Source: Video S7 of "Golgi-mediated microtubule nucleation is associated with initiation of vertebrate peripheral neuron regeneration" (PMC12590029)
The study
The authors dissect dorsal root ganglia (DRG) from adult rats and dissociate them into single sensory neurons, which cuts their axons (the injury). They film or fix the cultured cells at set times after injury, and test what the Golgi and the Golgi-associated protein AKAP9 do in the neurons' response.

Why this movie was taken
It is the control for an AKAP9 CRISPR knockout experiment. The neuron followed expresses GFP-GPI (green), which labels cell membranes, and does not carry the knockout construct. Magenta is the blue fluorescent protein made by the knockout construct, so it marks cells that carry it; in the companion movie the filmed neuron carries it. Single panel, live widefield time-lapse with a 40x objective, deconvolved, covering 24 to 40 h after injury. The methods give one image every 10 to 20 min; the file has 61 frames. No clock or scale bar is visible in the frames supplied.

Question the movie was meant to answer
How do the shape and outline of an injured neuron without the knockout construct change, if at all, over this period?

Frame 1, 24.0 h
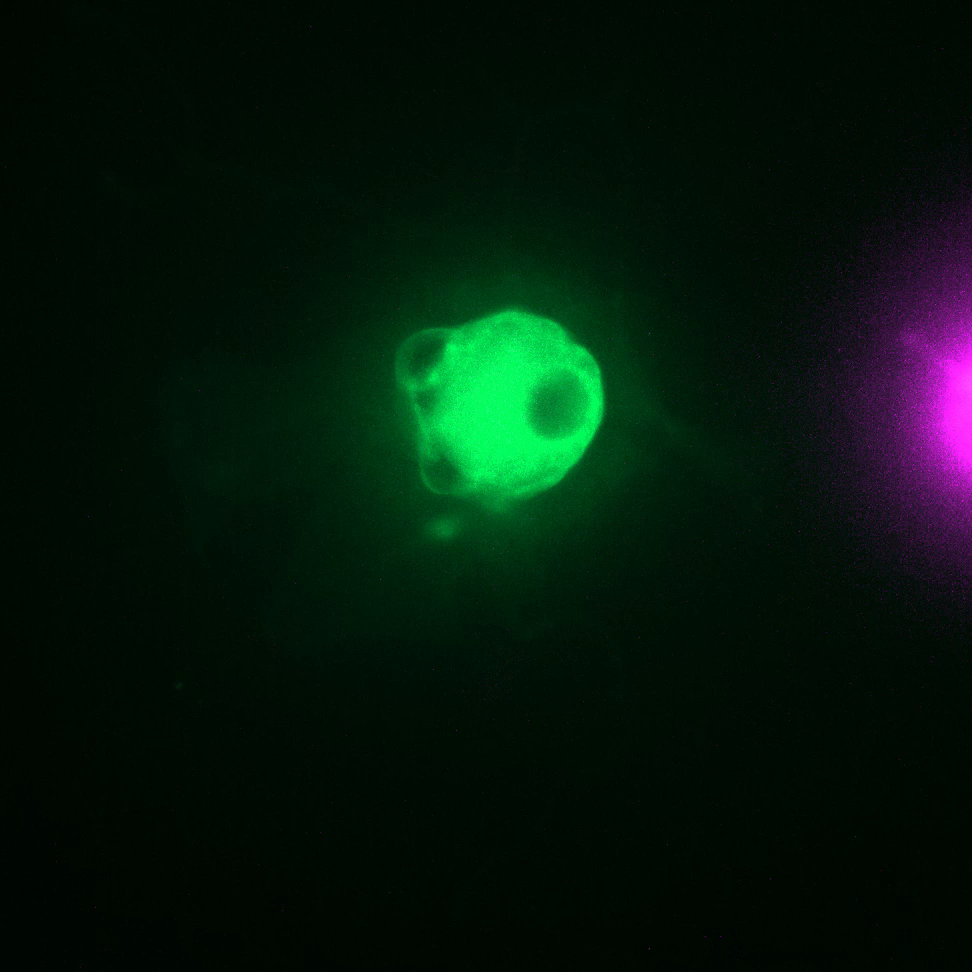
This neuron is an adult DRG sensory neuron one day after dissociation cut its axon, and it has already begun to regrow: very faint sheets, a short broad process and thin branched neurites surround its rounded cell body, below the plane in focus. DRG neurons normally have one axon stem that splits toward the periphery and spinal cord; here no process dominates. GFP-GPI is made in the ER, passes through the Golgi and reaches the outer leaflet of the plasma membrane. The strong signal throughout the cytoplasm is therefore probably the ER and Golgi pool plus out-of-focus surface membrane, and the Golgi itself cannot be picked out.

The large round area without GFP is most likely the nucleus. It lies close to one side of the cell, as is known for axotomized motor neurons (PMC1079867), though one frame cannot tie this to the injury. On the opposite side, thin labelled membrane bulges around dim interiors. These could be blebs or vacuoles, or membrane draped over an unlabelled neighbouring cell.

In other cells, AKAP9 anchors signalling proteins and microtubule nucleation at the Golgi and centrosome (PMC5837996). This neuron shows no knockout marker, while a neighbour at the field's edge does, so it will show how the outline behaves without the construct.

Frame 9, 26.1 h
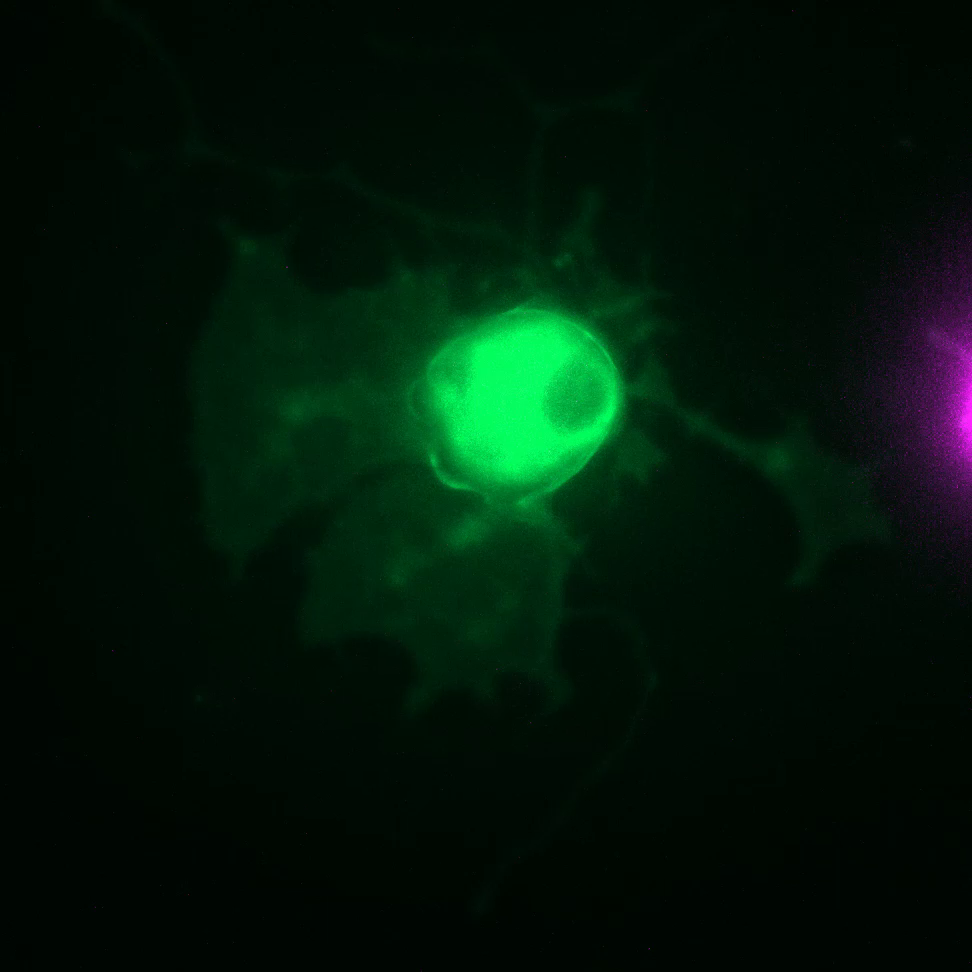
The neuron is spreading on its substrate, remodelling thin membrane sheets and pushing out a process with a growth cone, while its cell body stays almost where it was. The sudden clarity of the sheets and neurites by 24.8 h is mostly a focus shift toward the substrate, and the whole field slides slightly during the first hour; the bulges' changed appearance is therefore no proof that they collapsed.

Beyond this, the changes are real and local. The sheets and cell body together cover about 9% more area at 26.1 h than at 24.8 h. The growth cone fans out and advances by roughly a third of a cell-body diameter after 24.5 h, while the shaft behind it thins. The lower sheet pushes forward into several points. The sheet opposite the growth cone raises its upper corner and pulls in its lower one after 25.3 h. Actin assembly probably drives the advancing edges. The concave arcs between points suggest contractile tension between adhesions. Fine branched GFP-GPI-labelled processes run farther out, though not all can be traced to this cell. The neuron is thus multipolar, with no single axon clearly dominant.

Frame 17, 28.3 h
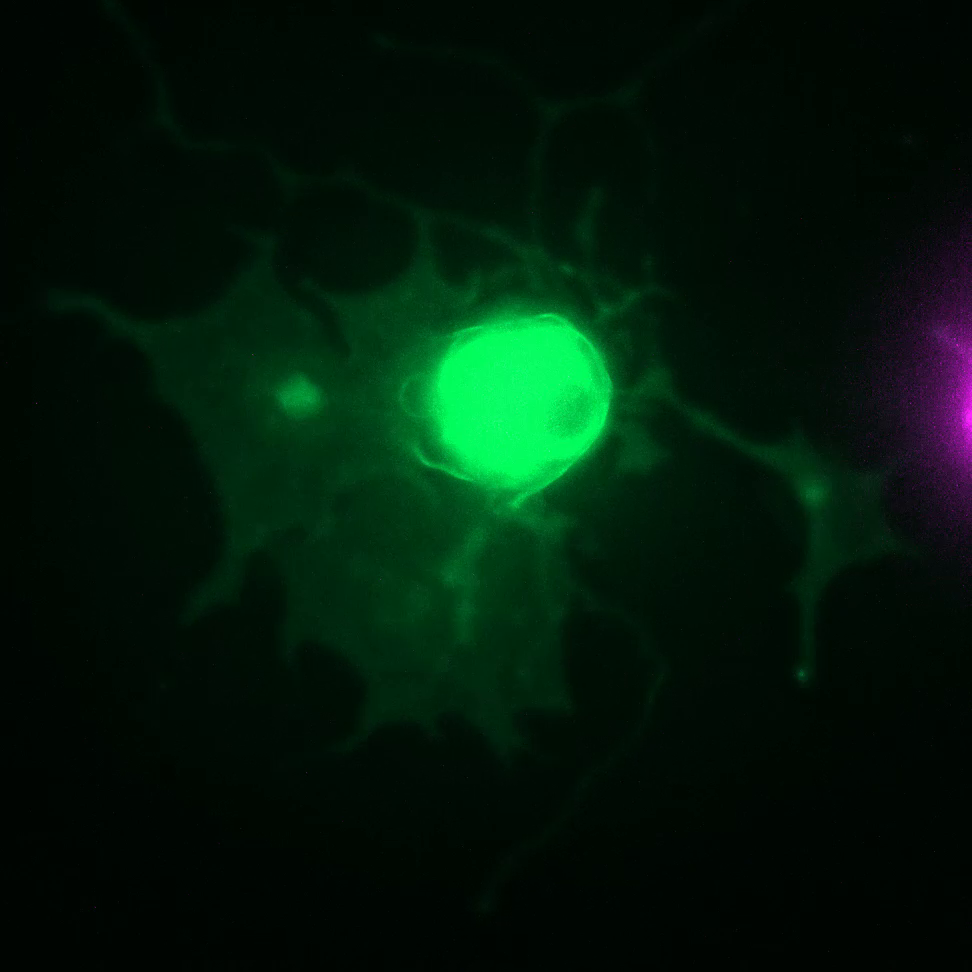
The neuron keeps enlarging its sheets, which with the cell body cover about 15% more area by 28.3 h, while their edges narrow into processes, mostly after about 27.5 h. The sheet opposite the growth cone becomes concave between its adhesive points while one corner shoots out as a slender process; its lower corner also narrows. Contraction between anchored points plus local actin assembly at the tips would explain this. The lower sheet fills in its notches by 26.9 h, then puts out new points. One reaches the fine lower neurite at 27.5 h and then withdraws, so protrusion here is exploratory. By 28.0 h the lower sheet meets the first sheet, narrowing the wide gap between them, while a separate cleft opens on the first sheet's other side, toward the upper neurites.

The growth cone pulls one side into a thin, bright-tipped branch but keeps its other corner, so it is probably branching, or starting to turn. A diffuse GFP-GPI patch within the first sheet condenses into a compact spot by 26.9 h, perhaps gathered membrane vesicles or a thicker fold.

The small ring beside the cell body persists for two hours, making a short-lived actomyosin bleb unlikely.

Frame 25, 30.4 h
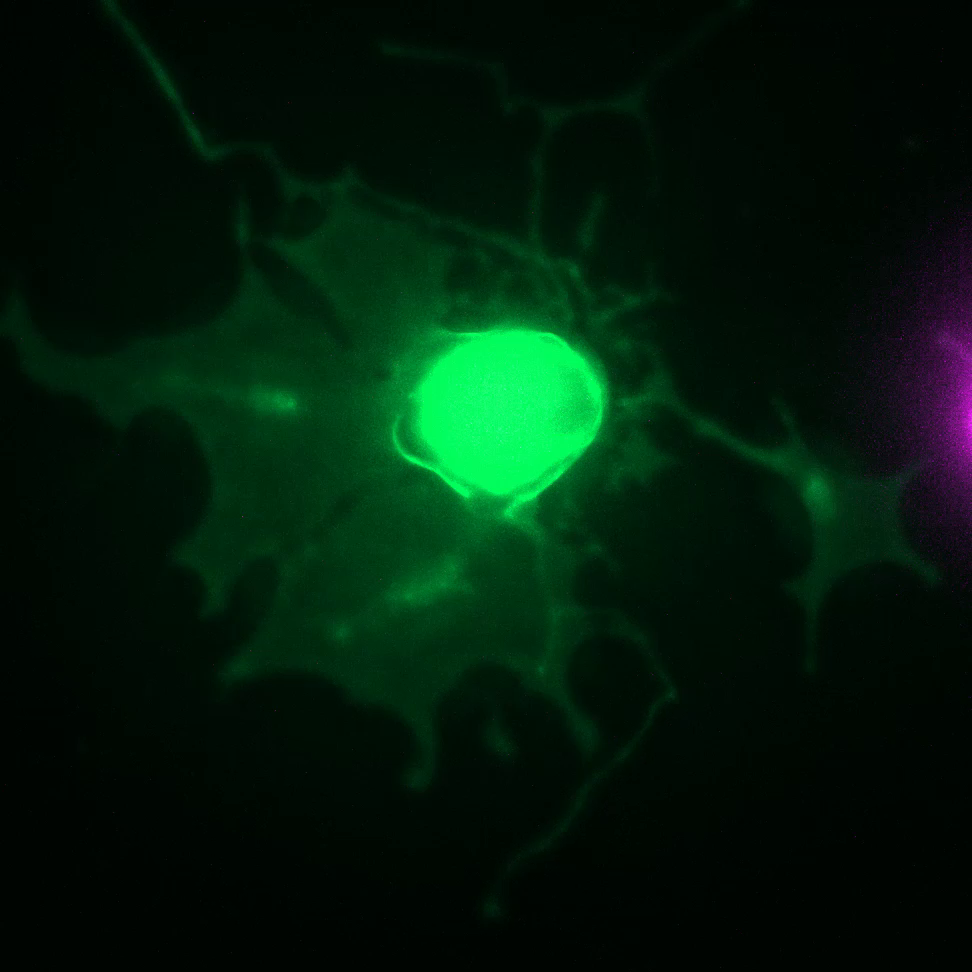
The neuron gains area on several sides and lights up its long neurites, while its longest new process runs opposite the growth cone. That process first fills into a blunt lobe by 29.1 h, then lengthens most after 29.6 h. The upper sheet grows by more than half and reaches a thin neurite. The compact spot in the first sheet stretches along the process, and the lower sheet's patch similarly elongates toward a corner. GFP-GPI-rich membrane or organelles may be aligning along microtubules; folds pulled by tension could look the same.

From about 28.5 h the fine neurites brighten, nearly fivefold in the one running out past the upper sheet and about threefold in the lower one, while sheet margins gain only about a quarter. Membrane carrying newly made GFP-GPI is probably reaching them, which would make them branches of this cell; better focus could add to it.

Other edges turn over faster. The lower sheet retracts after 28.5 h, leaving a membrane remnant where its tip had adhered, then extends new points by 30.4 h. The first sheet's lower process withdraws by 29.3 h. The growth cone extends its outer corners, but its side branch stalls, weakening my idea of turning. The small ring is gone by 30.4 h, and the cell body begins to shift toward the first sheet.

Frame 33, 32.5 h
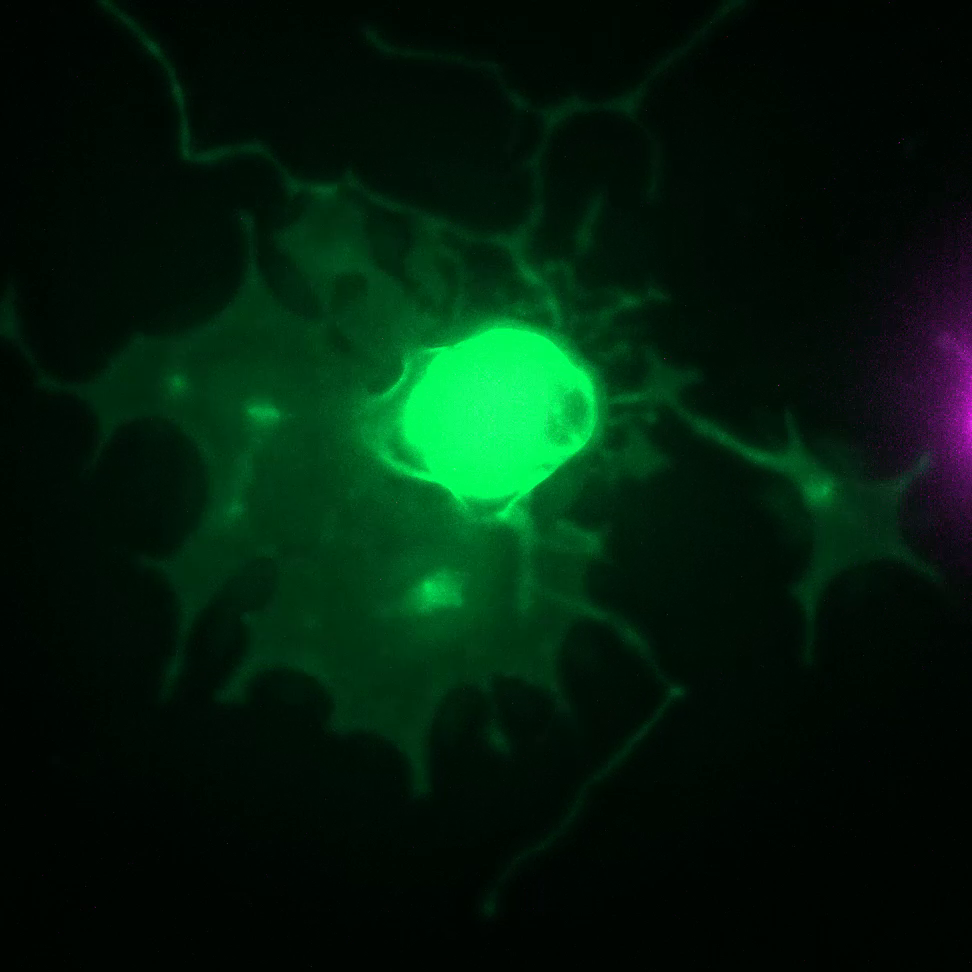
The neuron withdraws the process it had extended opposite the growth cone: it pulls back quickly between 30.7 and 31.2 h, leaving its stuck tip on a thin thread. Losses like this nearly cancel the gains elsewhere, so the sheets and cell body together cover only about 3% more area by 32.5 h. By 31.2 h the same sheet's lower corner has lengthened into a slender process that persists.

The GFP-GPI-rich spot changes with it, briefly stretching, then contracting. From 31.5 h a second spot appears on the side toward the lower process, and by 32.3–32.5 h a string of signal links the two. Because this follows the extension, membrane or organelles probably move in after actin has opened the route, though folding under tension remains possible. The lower sheet's patch also rounds up, and a small spot appears in the upper sheet by about 31.7 h.

The upper sheet opens gaps after 31.2 h but stays attached to the neurite. The growth cone barely advances, while the lower neurite's link to the sheet strengthens by 31.2 h. The membrane beside the cell body becomes a concave arc as the body keeps edging toward the first sheet, suggesting tension rather than outward pressure.

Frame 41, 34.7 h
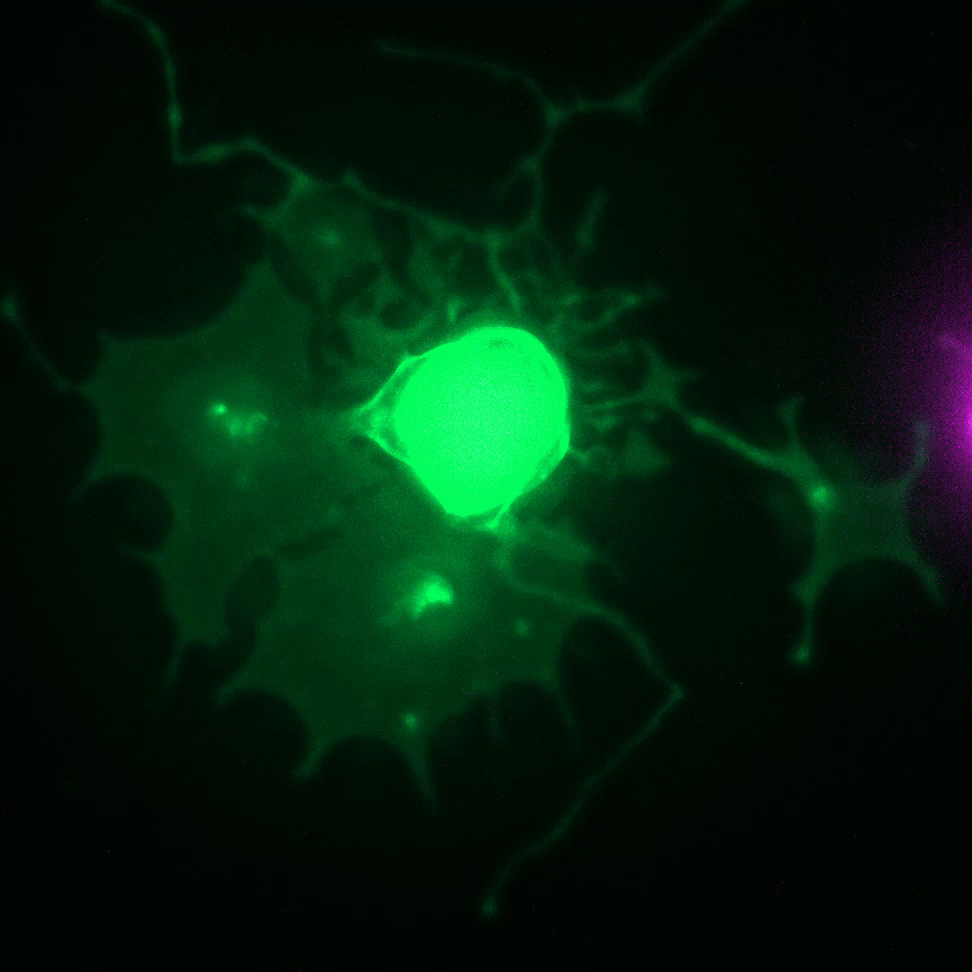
The neuron's cell body is being drawn farther toward its broad sheets, about a tenth of its diameter in this interval. Its far side, facing the growth cone, retreats and the fine processes there become more exposed, while the membrane arc on the near side sharpens into a cone pointing at the first sheet by 34.4 h. This strengthens the case for tension, probably from actomyosin pulling against adhesions under the sheets. The nucleus drops from view by 33.1 h; it may have shifted or rolled, or be hidden by the saturated signal around it.

The first sheet fills the bays on either side of its lower process, absorbing much of the free shaft while the tip stays where it had adhered. The anchored process thus seems to give the advancing sheet a fixed point. The string of GFP-GPI breaks up and the signal gathers centrally by 34.4 h, so that delivery did not last. The lower patch sheds and then loses satellite spots, other small spots appear near the lower sheet's edge, and the upper sheet's spot brightens. Such mobility favours vesicle clusters, perhaps recycling endosomes, over folds.

The lower sheet adds a point by 34.4 h, while the growth cone's body stays in place and only grows a curled spike.

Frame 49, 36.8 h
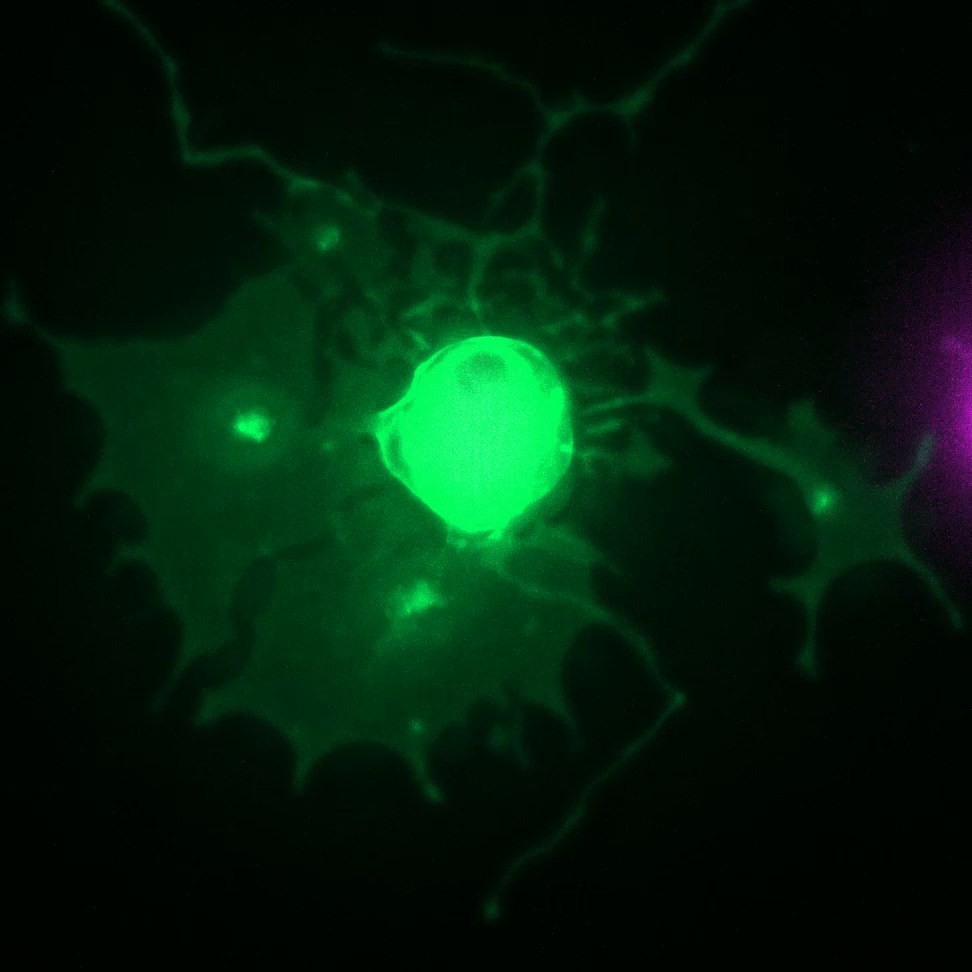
The neuron shortens the cone on its cell body but does not move back: the body holds its position beside the first sheet and shifts slightly toward the lower sheet. The membrane cone facing the first sheet stays sharp until about 36.3 h, then shortens and the cell body rounds up. An attachment may have slipped, or tension may now be spread over more of the skirt. A dim area appears faintly at the edge facing the upper neurites by 35.2 h and is clear by 36.5 h, probably the nucleus turning into view, although a vacuole is possible.

The first sheet's upper corner advances along the thread left by its earlier retraction, mostly by 35.7 h, so adhesions kept there may guide regrowth. The growth cone also changes: a spike at its neck swells into a lobe, its outer corner lengthens into a process, and its side branch adds a spur.

The first sheet's GFP-GPI clusters gather into one spot, and the upper sheet's spot brightens. Each sheet and the growth cone now holds such a focus, perhaps a local membrane store. In other cells, new GPI-anchored cargo passes through Golgi-associated recycling endosomes before reaching the surface (PMC7202783), one candidate for these foci.

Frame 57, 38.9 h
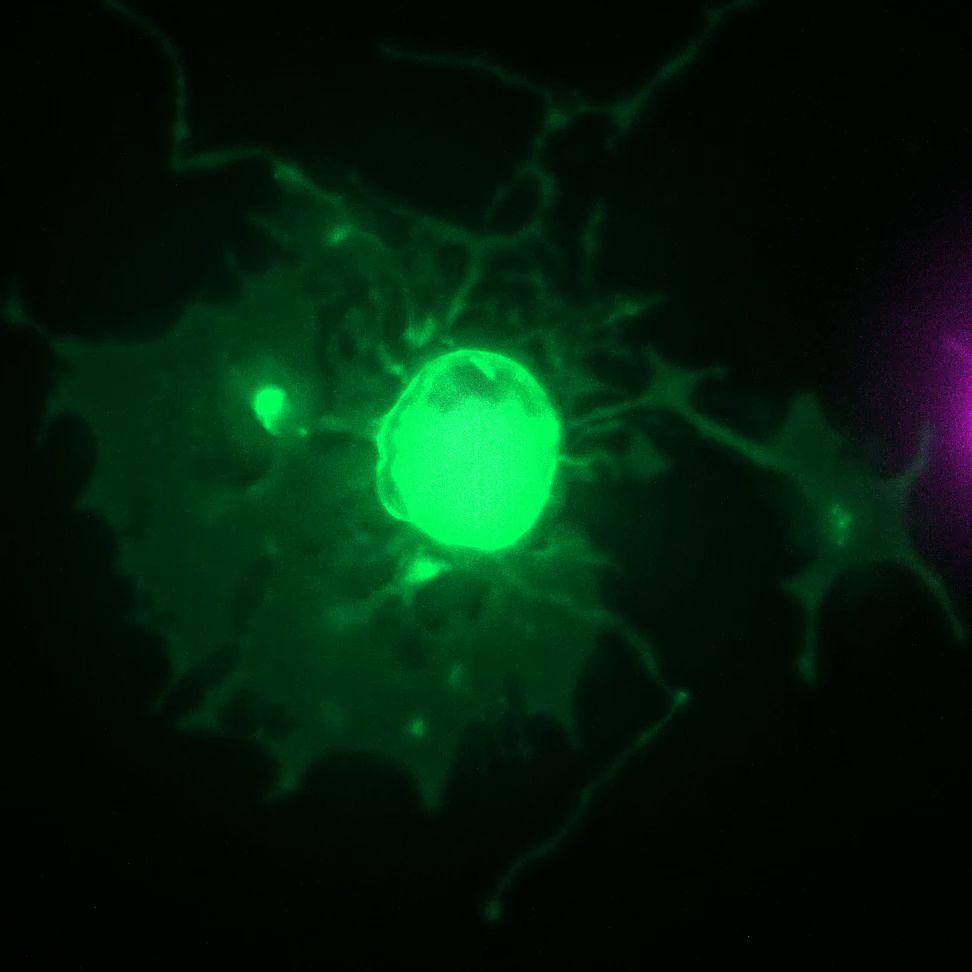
The neuron's sheets spread into a more continuous skirt, and its cell body keeps moving toward them, about a tenth of its diameter, even as the cone flattens. The cone sharpens again briefly at 37.1 h, then shortens and blunts. From about 37.6–37.9 h a thin strand runs from its former tip toward the first sheet, so the attachment probably thinned into a tether rather than breaking. Traction must therefore act on the body without the cone.

The cleft between the first and lower sheets is pinched by about 37.3 h into an enclosed slit and an outer notch, and several concave arcs on the first sheet fill in. Actin-driven spreading would do this, and the sheets may overlap rather than fuse. At the same time, dim patches open beside the first sheet's cluster and in the lower sheet from about 37.9 h, probably vacuoles or thinned membrane.

The lower sheet's GFP-GPI cluster moves toward the cell body, trailing a tail, farther than the body moves to meet it, as expected for inward transport along microtubules. The first sheet's cluster compacts and brightens, whereas the growth cone's breaks into dimmer puncta by 38.7–38.9 h, so these foci are not stable stores. The growth cone and the visible lower neurite tip barely advance; the upper neurites run out of the field.

